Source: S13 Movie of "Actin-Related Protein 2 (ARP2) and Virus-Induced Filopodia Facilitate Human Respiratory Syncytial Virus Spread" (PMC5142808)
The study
The authors infect human lung epithelial A549 cells with RSV and test what the actin-related protein ARP2 does during infection, using knockdown, virus titration, fixed-cell microscopy and live imaging. Other respiratory viruses are filmed for comparison.

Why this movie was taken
It is one of three parallel movies, each with a different GFP-expressing virus. Here the virus is human parainfluenza virus type 3 (HPIV3-GFP, MOI 0.1); no siRNA treatment is stated. All cells stably express LifeAct-TagRFP, which binds F-actin (red). Green is GFP made from the viral genome and marks infected cells. Single-panel live confocal imaging at 37°C, 63x objective, starting 24 h after infection, about one frame every 6 min; 207 frames. The printed clock (h:min:s) counts from the start of imaging and runs from 0:00:00 to 19:46:48. Scale bar 40 µm.

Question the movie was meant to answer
How do the shape, cell surface and movement of HPIV3-infected cells behave over time, and does the green signal change in neighbouring cells?

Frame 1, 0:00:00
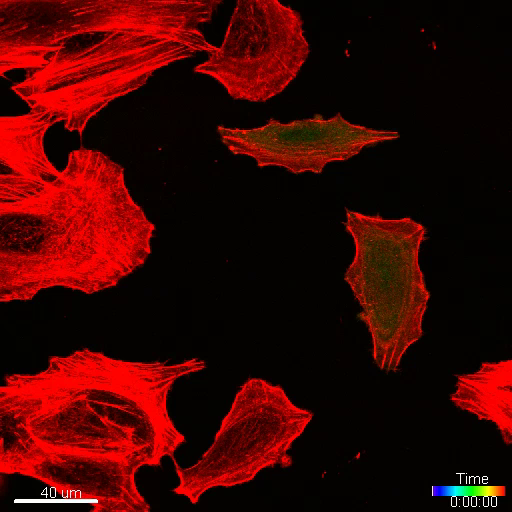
These A549 lung epithelial cells pull on the substrate through actin-myosin stress fibres anchored at adhesions, and advance by polymerising branched, ARP2/3-nucleated actin at their edges. LifeAct-TagRFP reports this F-actin. HPIV3 enters by fusing with the plasma membrane and replicates in the cytoplasm, where its polymerase transcribes the viral genes and the inserted GFP, so GFP reports established viral gene expression rather than entry. In other work, HPIV3 spreads by budding and can fuse neighbouring cells. The movie asks whether infection changes cell shape, surface protrusions and motility, and whether neighbours become GFP-positive.

At 24 h after infection, two well-separated cells express GFP, still weakly and diffusely through the cell body, suggesting modest accumulation so far. Both remain spread and attached: one is a spindle, the other a broad, elongated cell, with edges bowed inward between pointed attachment sites, as expected of cells under tension. Neither shows a conspicuous array of long filopodia. Their neighbours lack detectable GFP, so they are uninfected or not yet expressing enough. The clustered cells carry dense stress fibres, and one extends a broad, fan-like margin. LifeAct is dimmer in the infected cells, but also in some GFP-negative ones, so variable reporter expression probably contributes. Movement cannot be judged yet.

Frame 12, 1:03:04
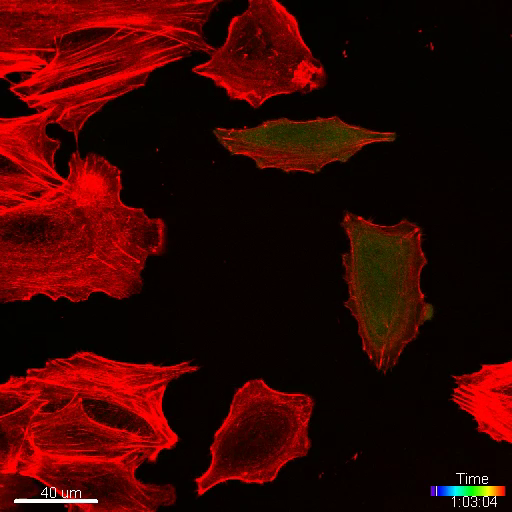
The GFP-negative cells are the more active ones this hour, remodelling their edges while the two infected cells largely hold their positions. The cell above the infected spindle builds an actin-rich ruffle at one corner, first clear at about 34 min and recurring later. The large fan-like cell pushes out a short, blunt lobe while the margin beside it pulls back, so protrusion is local and probably driven by branched-actin assembly. The lone lower cell draws in its narrow tail and broadens, consistent with rear adhesions releasing under myosin tension.

The infected cells stay spread and anchored, with no obvious long filopodia. GFP rises slightly in both, suggesting continued viral gene expression, and no neighbour has become positive. The broader infected cell now bears a small, GFP-filled bulge on its flank, probably a bleb of cytoplasm pushed out by pressure where the cortex is weak. LifeAct dims across most cells, so bleaching or focus is likelier than actin loss.

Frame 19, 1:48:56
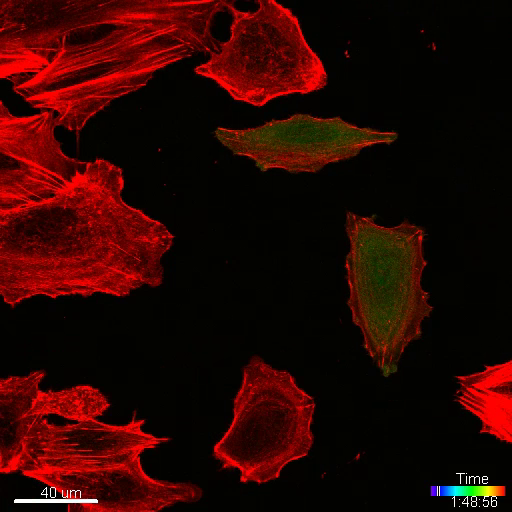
Myosin tension outpulls adhesion in one GFP-negative cell of the lower cluster. A gap opens between it and the cell below, its dense outer actin arc shortens and brightens, and between about 1:43 and 1:49 its spread margin collapses into a compact body with punctate actin. Slow tension build-up followed by sudden release suggests adhesions gave way; detachment, rounding for mitosis or early death are all possible. With no detectable GFP, this cannot be attributed to HPIV3.

The lone lower cell pushes a thin lobe from one end and then loses its opposite tail, a front-then-rear step of migration. The upper cell's ruffle comes and goes within minutes.

Both infected cells stay anchored without long filopodia. The broader one's flank bulge disappears, and others form on the opposite flank, again on the first side, and finally at its tapered tip; this rapid turnover supports blebbing. GFP stays confined to these two cells, rising slightly at most.

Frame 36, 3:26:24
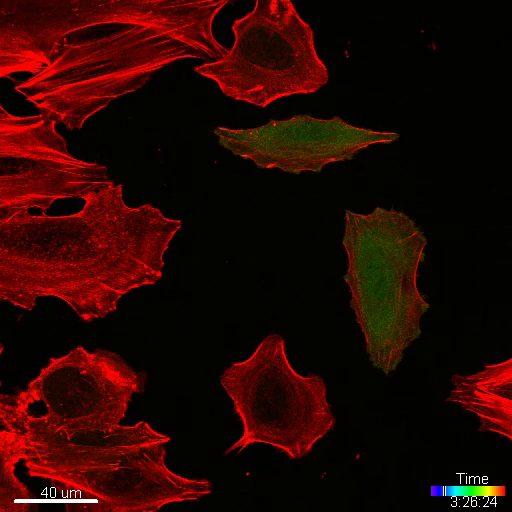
The collapse in the lower cluster proves reversible, so early death now looks unlikely. The compact, punctate body shrinks from view, the adjoining cell loses its stress fibres by about 2:34, and by 3:03 a cell with a clear nucleus has respread there, with a ruffle on its free side and a rough, punctate neighbour beside it. Rounding and respreading in little over an hour fits mitosis, but no chromosomes or furrow are visible, and transient detachment remains possible.

The lone lower cell advances roughly 10 µm, leading with its lobe and leaving a thin retraction tail. The fan-like cell pushes a lobe from its lower margin, which narrows under tension before the adjacent edge fills out, while gaps open along its upper neighbour.

The infected spindle stays put. The broader infected cell loses its tip bleb and fills its inward-bowed end with a lamella bearing only short spikes, so infection has not abolished protrusion. GFP rises slightly in both. It also begins to appear, very faintly and diffusely, in the upper cell and in cells of the lower cluster, while the fan-like cell stays at background. A second group has therefore probably started viral gene expression, without touching either visibly infected cell.

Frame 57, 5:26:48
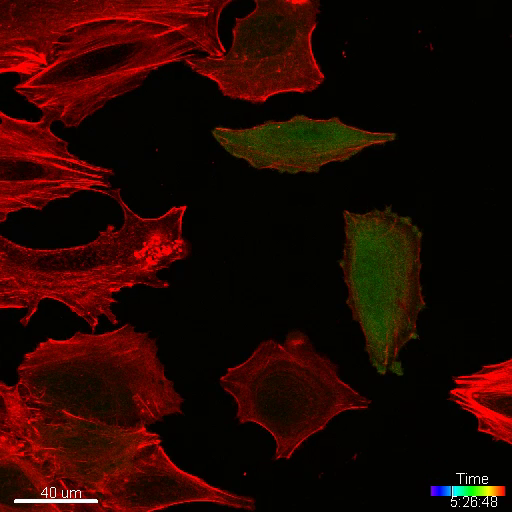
Viral gene expression is spreading through a second group of cells. GFP, still faint and diffuse, climbs in the upper cell, in lower-cluster cells including the respread one, and last in the lone lower cell, while the fan-like cell stays at background. None touches the original infected pair, so virus arriving through the medium or slow initial infection is likelier than transfer by contact.

Early expression does not stop spreading. The respread cell's actin ruffle shifts from one stretch of free edge to another, so protrusion is probably tried at successive sites, and by 5:27 the cell is broad and flat, with peripheral actin bundles suggesting that adhesions have taken load.

The fan-like cell instead loses area. From about 4:29 the gap along its upper neighbour widens as that margin retracts, leaving a thin tether, while its lower edge pulls back to spikes resembling retraction fibres. Actin-rich puncta and rings near its tip come and go, perhaps as dorsal ruffles. The lone lower cell extends a point toward the broader infected cell.

That infected cell fills its indented flank by about 4:07, then bears small GFP-containing blebs at both ends; the spindle stays anchored. Neither shows long filopodia. GFP rises modestly in both.

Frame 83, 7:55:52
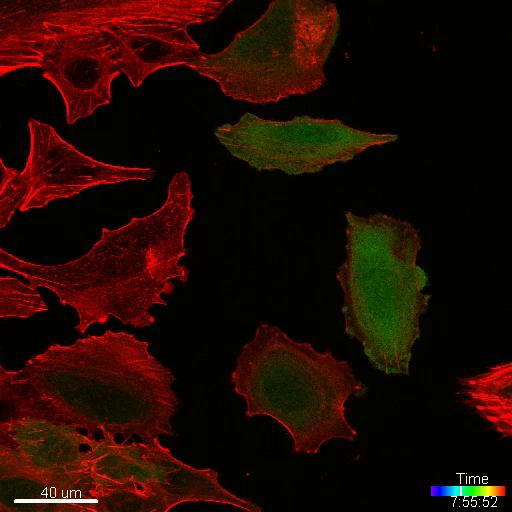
Several cells divide within about an hour and a quarter. Of the GFP-negative ones, the stress-fibre-rich cell above the fan-like cell becomes a compact, punctate body by 6:18, snapping their tether; two bodies lie there by 6:30 and respread with new stress fibres by 7:04. Its upper neighbour rounds by 6:41, shows a waist between two lobes at 6:53, and by 7:33 is two cells with clear nuclei. Loss of stress fibres, waist and one-to-two outcome identify mitosis, and make it the likelier reading of the earlier collapse.

In the lower cluster a cell already carrying GFP also rounds, by 7:16, and from 7:27 two GFP-positive bodies respread in its place, very probably daughters; its dimmer, tapered neighbour rounds and splits at about the same time. Early HPIV3 gene expression therefore does not block division, and here adds positive cells by inheritance.

GFP strengthens in the upper cell, the lone lower cell and the cluster. Brighter-LifeAct cells stay dark, so bleed-through is unlikely; signal over nuclei suits freely diffusing GFP.

The original pair brightens modestly and stays anchored without long filopodia. The spindle adds a small corner lobe, the broader cell a flank bleb. The fan-like cell's actin puncta shift and recur, favouring dorsal ruffling, before it extends a finger-like process.

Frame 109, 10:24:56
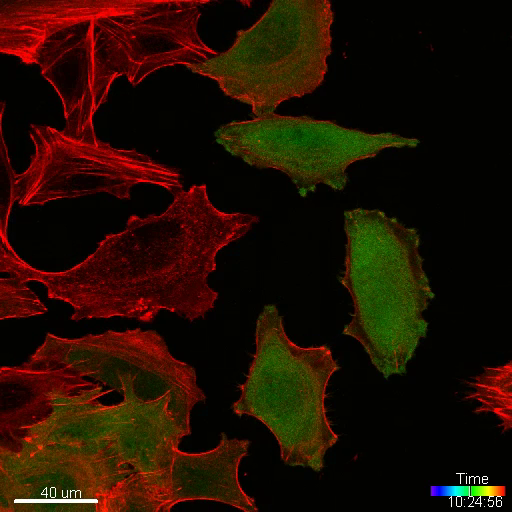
Viral gene expression is strengthening in the second wave of infected cells: GFP rises clearly in the lone lower cell, the upper cell and the lower cluster, narrowing the gap with the original pair. A cell at the field edge, behind the fan-like cell, begins to gain it very faintly. The fan-like cell and its upper neighbours remain negative.

The infected spindle, long anchored, now reshapes. It sends a lobe from its upper flank that touches the upper cell by about 8:47 and stays as a short bridge, lengthens its tapered tip by roughly 10 µm, and pushes a blebbing lobe from its lower flank by 10:02. The actin boundary and unequal GFP levels argue against fusion at the bridge. The broader infected cell stays put, with small marginal blebs. The lone lower cell extends a process and draws its flanks inward, leaving short, fine spikes, probably retraction fibres.

The GFP-negative fan-like cell remains very active: its finger-like process reaches its upper neighbour by 8:47, its free margin spreads with actin arcs suggesting retrograde flow, and ruffling shifts to its lower edge. The upper infected cell's actin patch fades and recurs, so infection has not abolished ruffling.

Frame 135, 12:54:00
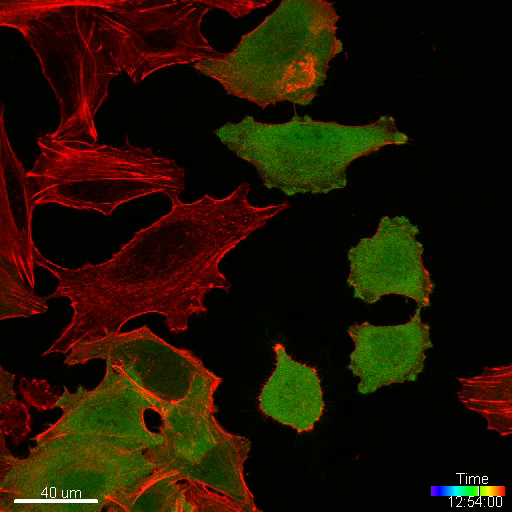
The broader infected cell divides, so HPIV3 gene expression has not blocked mitosis or cytokinesis here. Still spread at 10:48, it rounds by 10:54 amid fine retraction fibres, and at 11:05 a narrow bar excluding GFP crosses its middle, as expected of chromosomes on a metaphase plate. By 11:16 there are two small daughters; by 11:39 both are spreading with short, fine processes, first joined by a central, actin-rich bridge. As they flatten, only fine threads remain on one flank, perhaps bridge remnants or drawn-out contacts. Both inherit similar GFP, so this doubling of positive cells is inheritance, not spread.

The lone lower infected cell, still spread at 12:48, rounds by 12:54, gaining a bright, spiky cortex amid faint retraction fibres. Its GFP now looks uniform where the nucleus had been dimmer, which suits mitotic entry. Beside the lower cluster a GFP-negative cell rounds from about 12:37 and is two punctate bodies by 12:54, so uninfected-looking cells divide in the same way.

The infected spindle fills its blebbing lobe into a broad margin, and its bridge to the upper cell thins to a thread, arguing further against fusion. The upper cell's actin ruffling recurs. The cell at the field edge behind the fan-like cell keeps gaining GFP.

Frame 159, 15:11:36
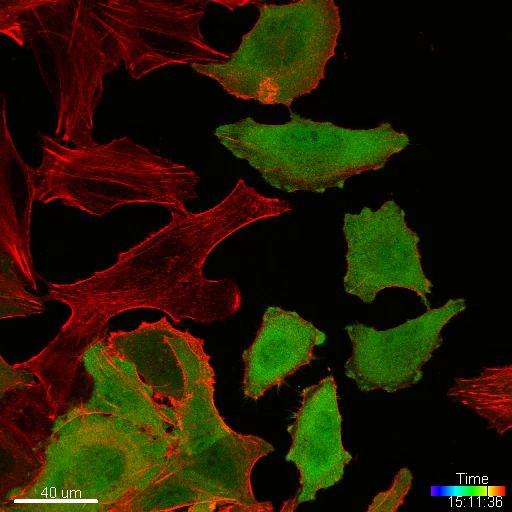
The lone lower infected cell completes division. At 13:00 a GFP-excluding bar, probably the metaphase plate, crosses the rounded cell; by 13:11 it is two blebbing daughters, soon with actin-rich cortices, and by 13:40 both are spreading through blebbing lobes with dimmer nuclei. They then separate, leaving fine spikes, probably retraction fibres. One pushes out a bleb-tipped process and withdraws it by 14:48. HPIV3 has again permitted division, and the new positive cells arise by inheritance. The broader cell's daughters remain linked by a thread under about 2 µm wide; the lower extends a tapered process beside it.

The two GFP-negative bodies beside the lower cluster respread by 13:17, completing a division. Within the cluster, gaps close while adjoining cells keep unequal GFP, arguing against free cytoplasmic mixing.

The cell at the field edge behind the fan-like cell is now clearly GFP-positive, and a stress-fibre-rich cell at the opposite edge very faintly so; neither touches a bright infected cell in view, which suits infection through the medium or late expression. The fan-like cell stays negative, draws in its free flank and gathers its protrusion into a blunt, actin-tipped lobe.

The infected spindle smooths its lower margin; the upper cell's ruffling patch fades, shifts and returns. A GFP-positive process enters from below, so it is not local conversion.

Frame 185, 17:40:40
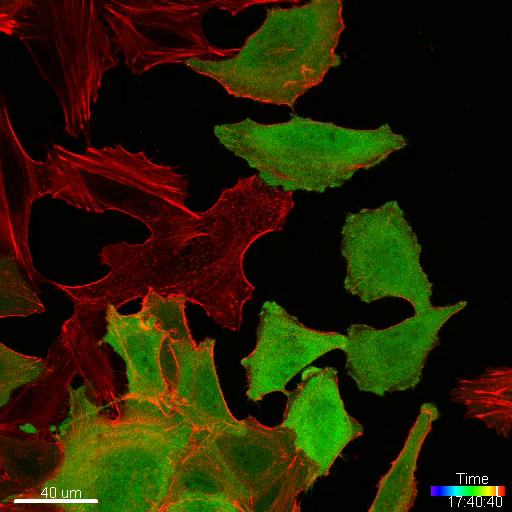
The infected cells are now making contacts through processes and spreading margins, so HPIV3 gene expression still leaves protrusion and adhesion working. One daughter of the lone lower cell reaches the lower daughter of the broader cell by 15:34 and keeps that contact. Its sister broadens, blebs and meets the lower cluster. Their persistently unequal GFP argues against fusion at these contacts. Between the broader cell's daughters, the thread starts to thicken at about 16:03 as the upper daughter spreads along it, reaching about 6 µm by 16:26 and 8 µm by 17:35; renewed spreading is plausible, but retained continuity or fusion cannot be excluded. The infected cell entering from below extends roughly 30 µm behind a bleb-like tip.

A large, strongly GFP-positive cell in the lower cluster spreads with concentric actin arcs and, from about 15:17, bears GFP-filled beads up to about 20 µm beyond its margin, over dimmer neighbours. They may be tips of very thin processes or fragments left as the margin withdrew.

The fan-like cell loses its actin-capped lobe; its lower margin is drawn to a point while its upper end broadens to meet the infected spindle, without becoming positive. The cell at the field edge behind it keeps gaining GFP. The upper cell's ruffles fade and recur.

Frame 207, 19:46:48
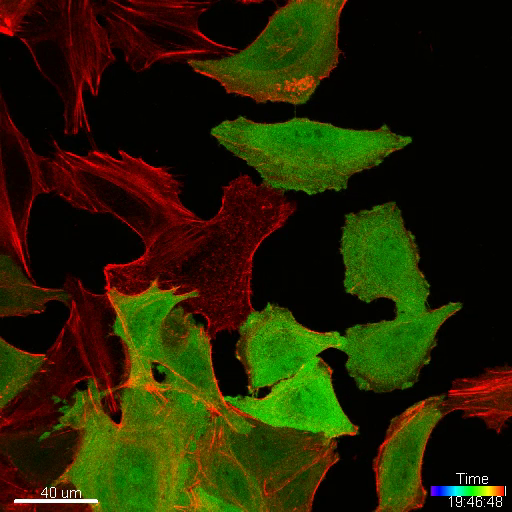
The infected cells end the movie still spreading and making contacts. The brighter daughter of the lone lower cell swings a blebbing lobe toward the lower cluster by 18:21, then flattens it into a tapered process along the cluster's margin, as its upper edge meets its sister. Unequal GFP argues against fusion here. The link between the broader cell's daughters thickens to about 12 µm without a visible boundary, so fusion or retained continuity remains open.

The infected cell from below reaches a stress-fibre-rich neighbour by 18:09, then broadens with actin bundles along its edge, suggesting contact gave it anchorage. That neighbour is itself faintly GFP-positive, with signal that had been rising for hours before contact, so its expression did not need this contact. The fan-like cell loses its flank tether and spreads downward into contact with infected cells; it stays at background, so contact brings no detectable conversion within this time.

Within the cluster, a dim cell's lens-shaped portion narrows and a hole opens there by 19:07, probably through withdrawal under tension. The large cluster cell loses its distant beads and ends with fine, bead-tipped, GFP-filled processes up to about 15 µm long over its neighbours. They are local: the other infected cells keep short spikes and blebs. The upper infected cell's ruffling recurs.

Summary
A549 cells stay spread by balancing actin-myosin tension against adhesion, and advance by polymerising actin at their edges. LifeAct reports this F-actin, and GFP reports HPIV3 gene expression. At 0:00 two separate cells express GFP weakly. They brighten gradually and stay anchored while their neighbours ruffle, retract and divide. A second group, the upper cell, the lower cluster and then the lone lower cell, shows faint GFP from about 3:26–5:27 and is plainly positive by 7:56–10:25; a cell at the field edge follows, clearly positive by 15:12. Infection leaves the actin machinery working. The spindle builds a broad flank from a blebbing lobe (10:02–12:54), small blebs come and go, and the upper cell keeps ruffling. GFP-positive cells divide in the lower cluster (about 7:16–7:27), in the broader cell (10:54–11:16) and in the lone lower cell (12:54–13:11), and daughters inherit GFP. From 15:34 processes and spreading margins bring infected cells into contact. Marked GFP differences between most touching cells argue against extensive fusion. The fan-like cell stays negative to 19:47.

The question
Partly answered. HPIV3-infected cells remain attached and mostly compact, with short spikes, transient blebs and local lobes (0:00, 7:56, 15:12, 19:47). Conspicuous long filopodia are absent except on one large lower-cluster cell, which bears GFP-filled beads up to about 20 µm out and then bead-tipped processes of about 15 µm (15:17–19:47). The original pair barely travels, although later infected cells extend processes and shift position, and one enters from below, so infection does not abolish movement. Previously negative cells do gain GFP (compare 1:49 with 5:27, 7:56 and 15:12). However, most were not touching a visibly infected cell when their signal began, so spread through medium, delayed initial infection and off-field sources cannot be separated; later increases in positive cells include division. Without an uninfected control in the same field, tracking or ARP2 knockdown, no virus-specific effect or ARP2 role can be concluded.

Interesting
1. GFP-positive cells divide at least three times, two of them with a GFP-excluding bar that looks like a metaphase plate (11:05, 13:00), so HPIV3-positive cells can increase without new entry. GFP-negative cells here, and a mock-infected cell in a companion movie of the study, divide too. I am confident of the divisions, but not of whether their rate is normal. A chromatin reporter and lineage tracking in infected and mock cells would test this.

2. The upper cell's actin patch recurs and shifts for hours (7:56, 15:12, 19:47). It could be dorsal ruffling, perhaps with macropinocytosis, or actin at a viral assembly site. Ruffling at one corner preceded detectable GFP, and the GFP-negative fan-like cell makes similar patches, so viral cause is doubtful; confidence is moderate for ruffling and low for function. Dextran uptake, z-stacks, labelled viral proteins and ARP2/3 inhibition would help.

3. The link between the broader cell's daughters stays a thread of about 2 µm until about 15:45, then widens to about 12 µm by 19:47. Renewed spreading, failed abscission or viral fusion could explain it; the cause is not clear, because daughters inherit similar GFP. In other work HPIV3 produced minimal multinucleation in A549 cells (PMC13712803), and daughters in the mock-infected companion movie also stay linked for hours, so fusion need not be invoked. A membrane marker, photoactivation of one daughter and a fusion inhibitor would discriminate.

